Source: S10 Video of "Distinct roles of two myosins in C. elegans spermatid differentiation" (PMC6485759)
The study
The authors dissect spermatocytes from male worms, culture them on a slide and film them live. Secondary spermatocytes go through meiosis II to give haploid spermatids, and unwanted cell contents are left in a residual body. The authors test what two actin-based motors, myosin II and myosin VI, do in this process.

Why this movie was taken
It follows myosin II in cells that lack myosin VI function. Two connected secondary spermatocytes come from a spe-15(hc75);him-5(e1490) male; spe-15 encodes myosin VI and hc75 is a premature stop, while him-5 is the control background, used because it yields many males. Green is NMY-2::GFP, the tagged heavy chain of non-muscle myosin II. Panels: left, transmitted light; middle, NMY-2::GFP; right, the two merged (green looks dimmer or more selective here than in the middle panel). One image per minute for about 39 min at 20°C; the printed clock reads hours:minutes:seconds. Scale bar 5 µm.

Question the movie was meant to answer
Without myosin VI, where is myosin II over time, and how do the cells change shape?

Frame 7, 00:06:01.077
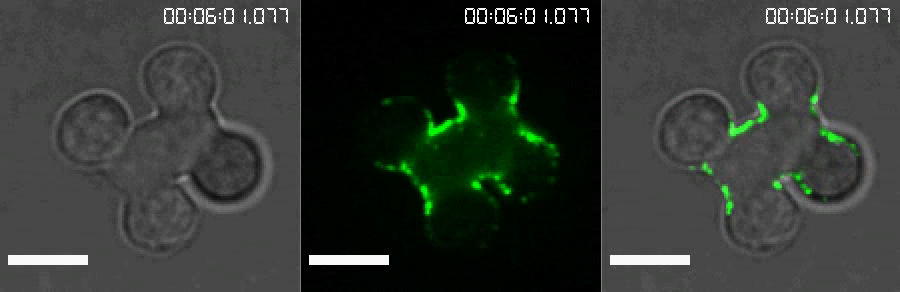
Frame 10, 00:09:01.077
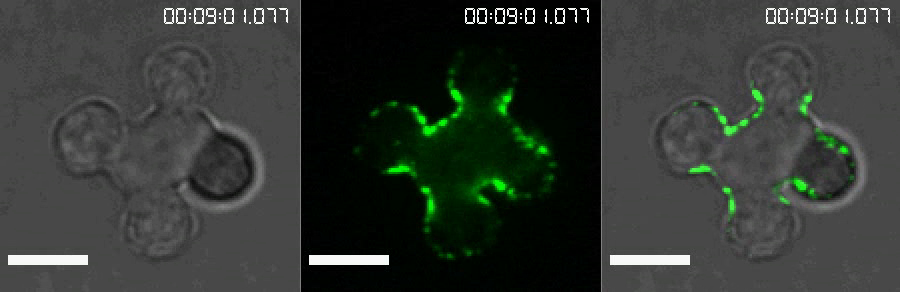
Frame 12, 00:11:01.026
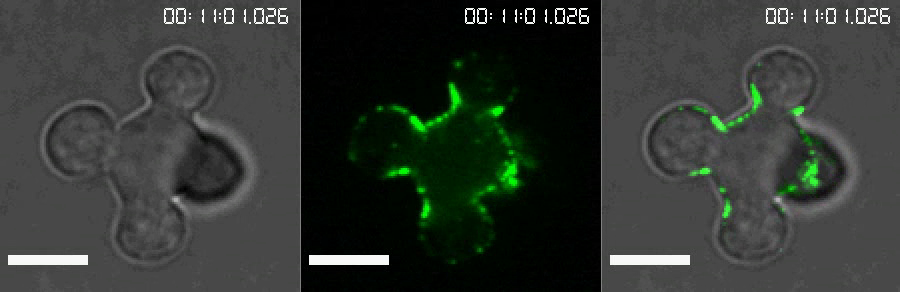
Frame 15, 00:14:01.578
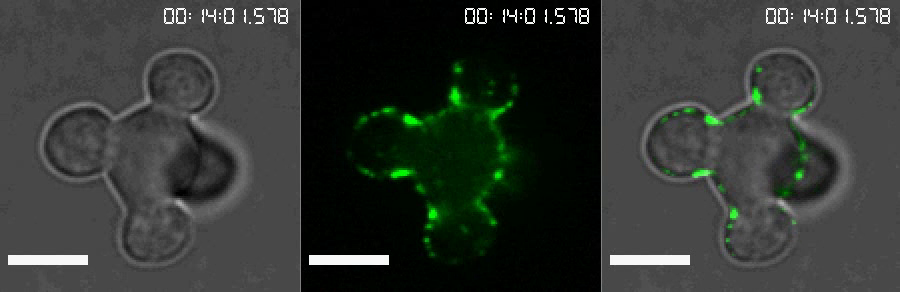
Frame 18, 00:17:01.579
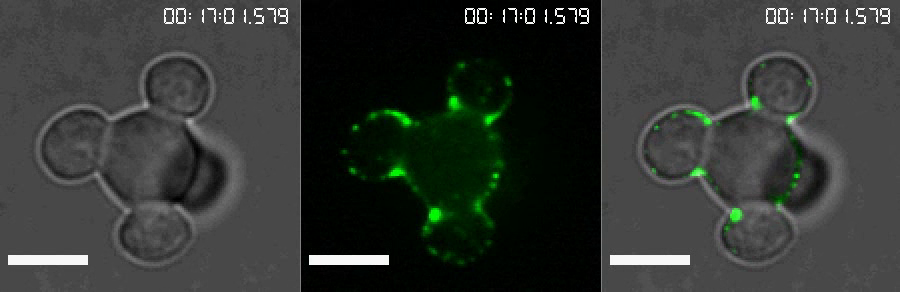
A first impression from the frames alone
Myosin II takes up a nearly reversed cortical polarity, beading over the spermatids while the residual-body rim empties. Frames show NMY-2 beads advancing from the necks onto spermatid sides and poles (frames 7-10). From frame 18 onward the free residual-body rim has few beads. According to the notes, control cells show the opposite. Inference: myosin VI, or the actin it organises, may set which cortex is permissive for myosin II, so its loss would change cortical identity rather than only block the final cut. A myosin-coated spermatid cortex could also squeeze cytoplasm into the residual body, which would explain swelling despite a nearly bare rim. This is the movie's main result and probably known to the authors; the reversed-polarity reading is the less explored part.

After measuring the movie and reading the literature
Without myosin VI, myosin II invades spermatids
In the one filmed group of worm sperm precursors lacking myosin VI, myosin II dots all three measurable sperm cells and piles up at their necks while the free edge of the discarded residual body loses its dots, which falls short of a true reversal.

During normal worm spermatid differentiation, myosin II spreads over the residual body and stays there while spermatids bud off without it. I asked whether losing myosin VI reverses that arrangement. Only one filmed mutant group shows myosin II, in one optical plane, so any claim about the residual body rests on n = 1.

In that group, all three in-focus spermatids acquire beads on their free caps, from almost none to about 0.3-0.7 per micrometre. The free rim of the residual body loses them: its two arcs fall from about 0.9 per micrometre to 0.00 and 0.29, with a detector false rate near 0.2. This holds at three thresholds and after scaling for fading. In a control group the same kind of measurement finds a beaded rim at 14 of 14 times to 50 minutes, and dark spermatids at all eight times scored. A second control looks alike by eye.

Several measurements speak against 'nearly reversed'. Spermatid cortex fades too, final brightness is about equal, spermatid share of green does not rise, and after frame 12 their bead density has no common trend. The share that rises is at the necks, 0.32 to 0.44. No common wave of beads runs from neck to pole: isolated pole beads exist from the first frames and six flanks disagree in direction.

The best account is lost confinement. Myosin VI and actin normally gather at the neck and seal it; none of 36 mutant connections sealed, and actin, microtubules and ribosomes also stay in spermatids. This cause is inferred, not seen. The proposal that actin sets which cortex accepts myosin II fits poorly, because other mutant cells keep strong SiR-actin on the free rim. Squeezing by spermatids is untested: they shrink slightly while the residual body grows, but open necks would do the same.

The source paper already has the main point: Fig 2H is this movie, with 10 of 10 cells, released spermatids carry 4.5 times the control myosin II, and a barrier is proposed. Left as new is the emptying rim, visible but unmentioned in its 30-minute image and absent from its even-coat model. Imaging actin and myosin II together through the full depth of several mutants would settle it.

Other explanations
1. Cortical identity switch (first reader). Tests needed: RB and spermatid actin in the same cell, and rescue; neither possible. For: late beads are denser on spermatids than on either RB arc (5 of 5 frames); actin is retained in mutant spermatids. Against: brightness only equalises and necks dominate; in other mutant cells the free rim keeps strong SiR-actin at 33 min in hc75 and about 53 min in qx529; released spe-15 spermatids show a compact NMY-2 blob over the DNA, not a coat. Lifeact in mutants is dimmer and more even, so the actin evidence is not unanimous. About 10%.
2. Late inactivation or turnover of NMY-2 on an unsealed RB. For: rim and spermatid excess both decline; RB interior haze stays about 26. Against: control rim stays beaded to 50 min. About 30% for the rim loss.
3. Plane, focus or bleaching artefact. For: one plane, focus adjusted by hand; internal spermatid dots increase late. Against: loss survives scaling for total green and threshold changes, and both arcs lose beads; outlines keep their radius. About 10-15% as main cause of rim loss; near 0 for spermatid beads.
4. Myosin-coated spermatids squeeze cytoplasm into the RB. For: spermatid radius 2.16 to 2.02 µm, RB 3.03 to 3.37 µm; as spheres about -30 µm3 for four spermatids and +44 µm3 for the RB. Against: the volumes do not match, spheres are assumed, the fourth spermatid was not measured and no force was tested; passive pressure through open necks predicts the same; spe-15(ok153) spermatids are absorbed by about 1 h 41 min (1 movie). About 15%.

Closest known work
Nearest, opened: PMC6485759 (source). Same movie, spermatid entry in 10 of 10, barrier model. Different: no mention of late rim loss or neck gain, and a uniform coat in its model; that is all that is left as new, n = 1.
PMC8021524 (myosin VI review, opened, passages only): repeats defective segregation on loss of NMY2 or spe-15; no redistribution of myosin II in the passages returned.
PMC11040104 (SPE-15 and HUM-8, opened, passages only): cites Kelleher et al. 2000 for RB and budding defects; no NMY-2 localisation in the passages returned. Kelleher 2000 was not found or read.
PMC10331462 (fly neuroblasts, not opened, abstract snippet): Arp2/3 affects timing of apical myosin II clearance; different system, not myosin VI.

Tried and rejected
Bleaching and dilution as full causes: rejected (20% green loss, 12% radius growth; loss survives scaling). Bead flow from neck to pole: six flanks disagree; neither flow nor its absence is claimed. A rise in spermatid share: came out negative. A common rise in spermatid beads after frame 12: came out negative. RB values in frames 8-11 discarded (RB not round, few left-arc points). First regional budget wrongly included the merge panel; replaced in a check. The 0.18 per µm late RB density of a check lies near the detector's false rate, so no fold-change is quoted from it. Absolute mutant-versus-control intensity not compared (display scaling, clipped black). S4 was opened but not measured; S14 not measured.

